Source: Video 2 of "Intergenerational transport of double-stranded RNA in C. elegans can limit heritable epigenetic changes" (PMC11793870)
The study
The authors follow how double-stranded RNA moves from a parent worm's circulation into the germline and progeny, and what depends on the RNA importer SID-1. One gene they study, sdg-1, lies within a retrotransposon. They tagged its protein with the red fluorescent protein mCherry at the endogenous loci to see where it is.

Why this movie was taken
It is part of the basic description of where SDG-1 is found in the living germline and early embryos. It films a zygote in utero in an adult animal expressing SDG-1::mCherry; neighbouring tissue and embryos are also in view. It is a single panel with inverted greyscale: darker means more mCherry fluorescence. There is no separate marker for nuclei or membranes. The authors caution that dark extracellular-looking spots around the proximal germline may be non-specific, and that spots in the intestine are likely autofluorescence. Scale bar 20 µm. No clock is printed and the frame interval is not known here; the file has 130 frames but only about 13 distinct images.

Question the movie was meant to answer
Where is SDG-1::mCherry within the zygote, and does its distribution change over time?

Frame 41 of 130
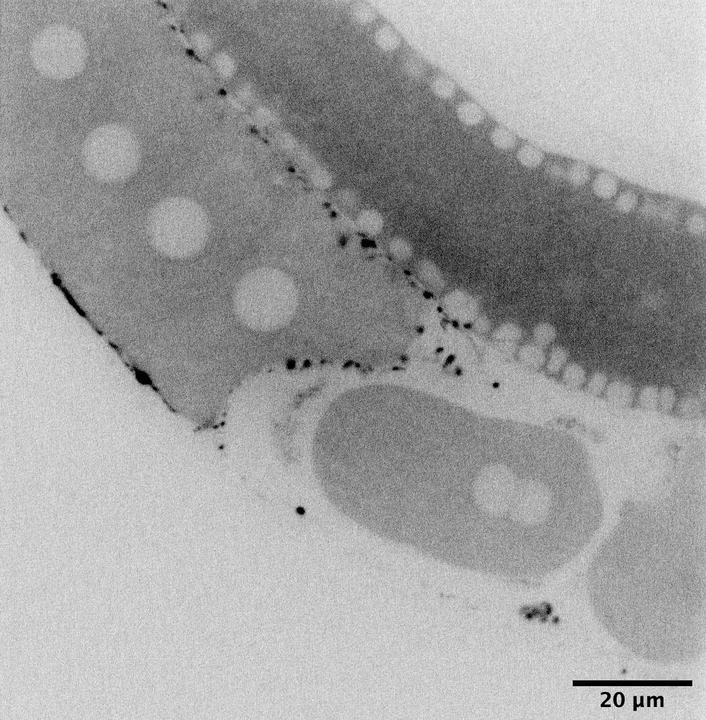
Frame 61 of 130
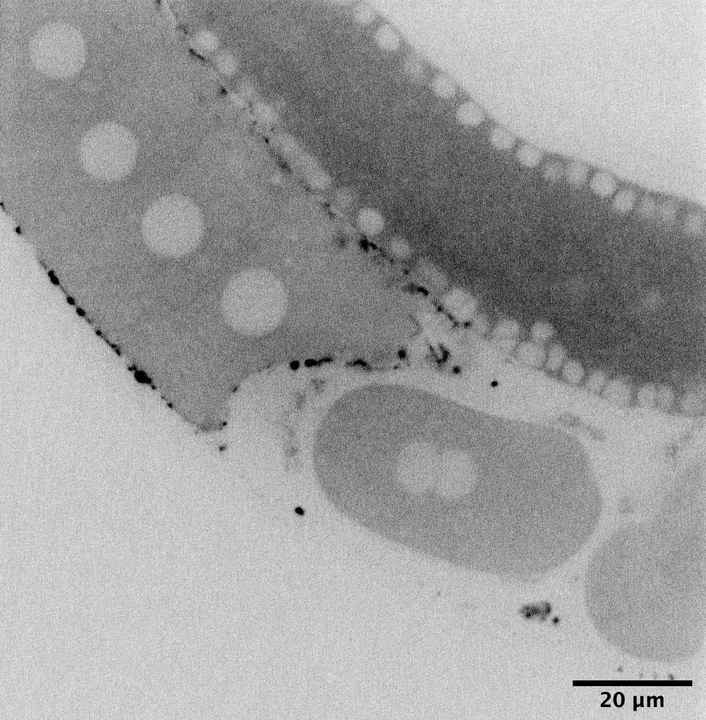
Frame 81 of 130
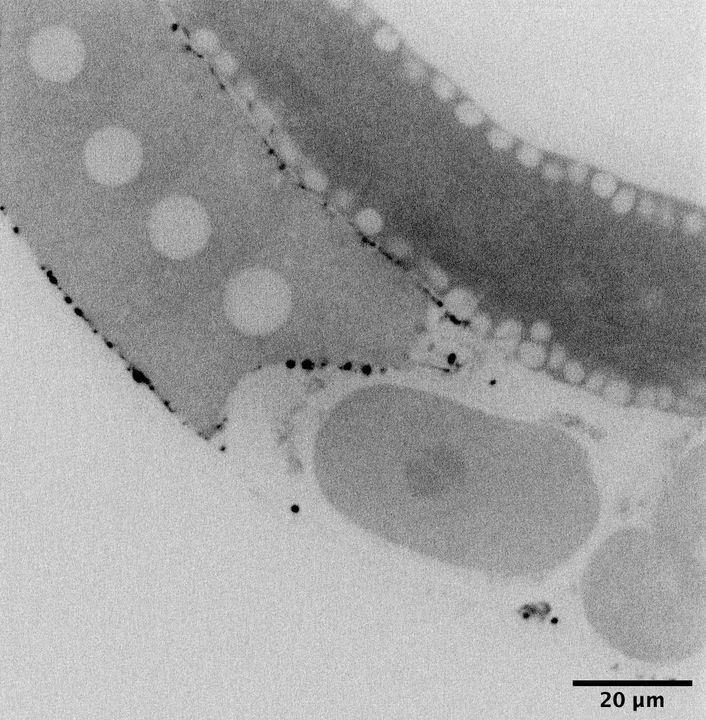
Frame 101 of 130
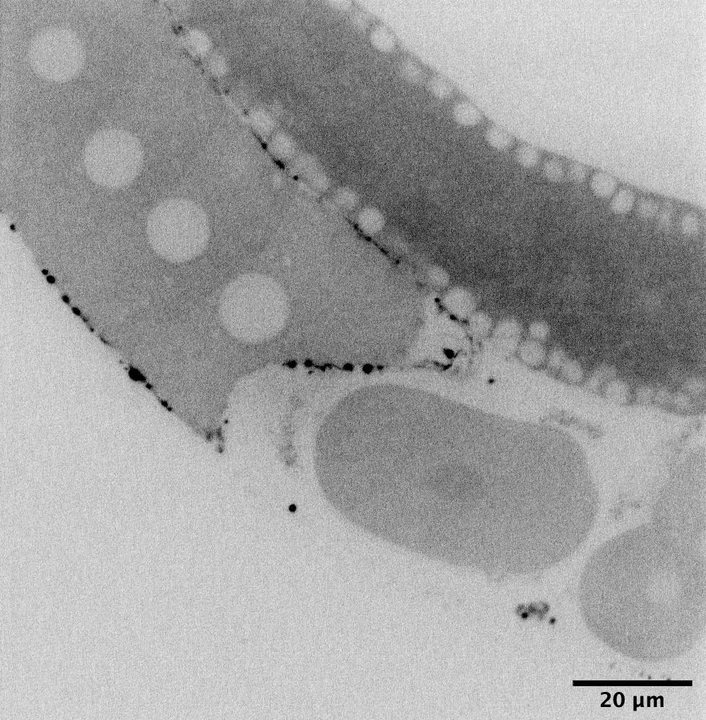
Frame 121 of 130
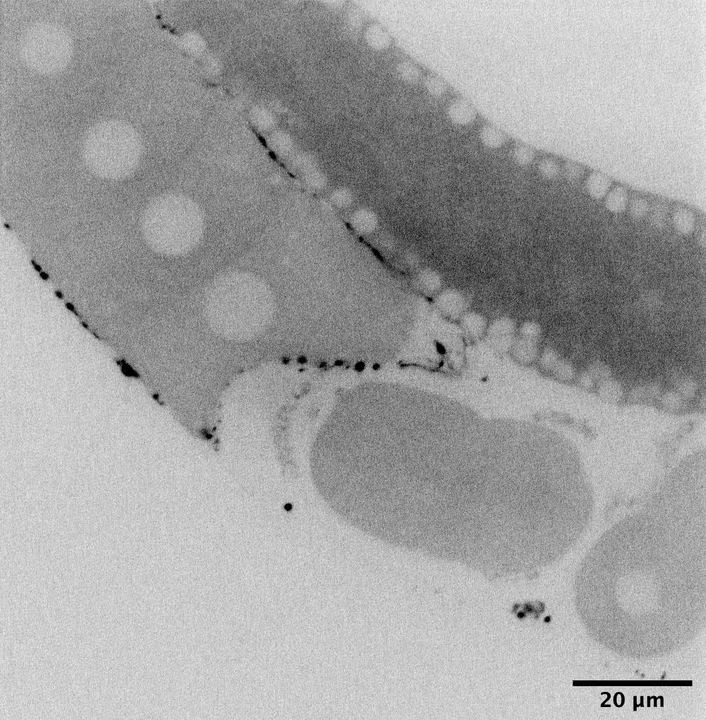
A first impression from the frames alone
The oocyte nucleus begins admitting SDG-1 while its edge is still sharp. Seen: this nucleus loses contrast with the cytoplasm in the last images, while the next oocyte's nucleus stays pale and both keep clear edges. Inference: the barrier becomes partly leaky, or import begins, before the envelope visibly collapses. Graded entry across an apparently intact boundary differs from the zygote, where the pale discs disappeared within one image interval. SDG-1 may therefore report an early, size-limited step of oocyte maturation.

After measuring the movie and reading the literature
Egg nucleus starts filling with SDG-1 before ovulation
In one filmed worm egg, next in line for fertilization, the tagged protein SDG-1 begins to enter the nucleus, clearly in the last image and slightly in the one before, while the nucleus still looks round; this is most likely the start of normal nuclear envelope opening, though no envelope marker was filmed.

What cannot be tested comes first: no envelope, pore, histone or inert-protein marker was filmed, and no z-stack, so whether SDG-1 enters before the barrier fails is open.

The oocyte nearest the spermatheca is about to resume meiosis, and its large nucleus is normally pale because SDG-1::mCherry is kept out. The reader saw this disc lose contrast at the end of Video 2. That is there, in 1 of 1 oocyte filmed across the change. Contrast holds at 37-39 grey levels for ten images, then gives 35.1, 33.4 and 27.8; the -2 and -3 nuclei stay within 1.5 SD. The nucleus darkens while the -2 nucleus fades, and radius and edge hardly change. A section shift of the needed size should have shrunk and blurred the disc.

The change is smaller than it looks. More than half of the fitted contrast loss is cytoplasm becoming paler, the -4 nucleus also lost a little contrast, and by ratio only frame 121 exceeds every earlier image. The firm statement is one clear image with a slight approach to it.

In all three other movies, about two animals, the -1 nucleus is darker than its cytoplasm. Videos 3 and 4 appear to continue Video 2, though this is inferred; in Video 4 the nucleus fades into a blurred patch and the oocyte ovulates. None of the three shows the onset.

The interpretation is partly supported. Entry with a visible outline is seen; an intact envelope is not. In other worm oocytes, inert tetrameric GFP and tubulin enter and exceed cytoplasm at breakdown, enclosed by ER after pore protein and lamin leave. A sharp outline followed by enrichment fits ordinary breakdown. A purely size-limited leak would level off at parity, and one fusion was imaged. Regulated import or export remains possible: exclusion needs SDG-1, and Video 1 stays enriched for 15 images. The comparison with the zygote is not secure, since its pale signal may also decline before it vanishes.

The source paper already reports -1 nuclear entry and links it to envelope breakdown. What remains is one oocyte's early time course and the swelling before it (30.6 to 34.8 px, neighbour 29.5 to 31.0).

Verdict: real, probably ordinary, a new case of known breakdown behaviour. An inert fluorescent protein and a pore or histone marker, filmed every few seconds, would decide.

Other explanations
1. Regulated import or lost export before any breach (about 20%). For: Video 1 enriched for 15 images; mCherry without SDG-1 is in nuclei, so exclusion needs SDG-1; MPK-1 enters the -1 nucleus in maturing oocytes. Against: organelle exclusion can give enrichment without import. Untested here.
2. Size-limited leak as a distinct step (under 5%). A leak alone predicts equalisation at 1; later ratios reach about 1.5. One fusion of about 64 kDa was filmed, so size is untested.
3. Section or focus shift (about 5%). For: -4 lost some contrast and the -1 cytoplasm paled at the last image. Against: -1 radius and edge kept, nucleus darkens while -2 nucleus fades, enriched nucleus in the probable continuation.
4. Bleaching or display scaling (under 2%): ratios of -2, -3 and -4 do not rise.

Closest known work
Nearest: PMC11222656 (opened). Same: worm -1 oocyte, cytoplasmic proteins (tubulin, inert 128 kDa tetrameric GFP) enter and then exceed cytoplasm at breakdown, enclosed by ER. Different: not SDG-1; has a histone leakage marker. Left as new: only one oocyte's early time course for SDG-1.
PMC11793870 (source, opened): same protein and oocyte, entry attributed to breakdown; no onset described.
PMC13277809 (opened, same group's 2026 preprint): SDG-1::mCherry excluded until breakdown in -1 oocytes, exclusion needs SDG-1, fusion about 64 kDa; no onset kinetics in passages read.
PMC10355831 (passages): stepwise pore disassembly in the zygote, first step leaves the barrier intact.
PMC8445601 (passages): MPK-1 in the -1 nucleus.
PMC7328010 (passages): histone loss marks breakdown, then tubulin enters.
PMC12495482 (passages): fenestrated ER envelope around the meiotic spindle.
PMC7028370: search result only, starfish envelope rupture.

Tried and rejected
Section shift (fits and sphere simulation); bleaching and scaling (neighbour nuclei); rim-first filling (profiles).
The claimed contrast with the zygote was not upheld: its brightest smoothed value above the median was 31.4, 27.5, 22.6 at frames 41, 51, 61, then 13.7 (background) at 71, so it too may decline before loss. That measure depends on focus and disc size. The dark spot at 81 (-24.3) stands only modestly beyond the ordinary minima of -13 to -19.
Edge sharpness does not hold for all enriched nuclei: sigma 4.4-5.4 px in Video 1 against 1.9-2.8 for its -2; in Video 3 3.5-4.4 against 3.2-4.3. Video 3's -1 radius falls from 36.8 to 32.3 px and its ratio from 1.63 to 1.48, which may include section change.
Delay from onset to ovulation not derived: gaps between videos are unknown.

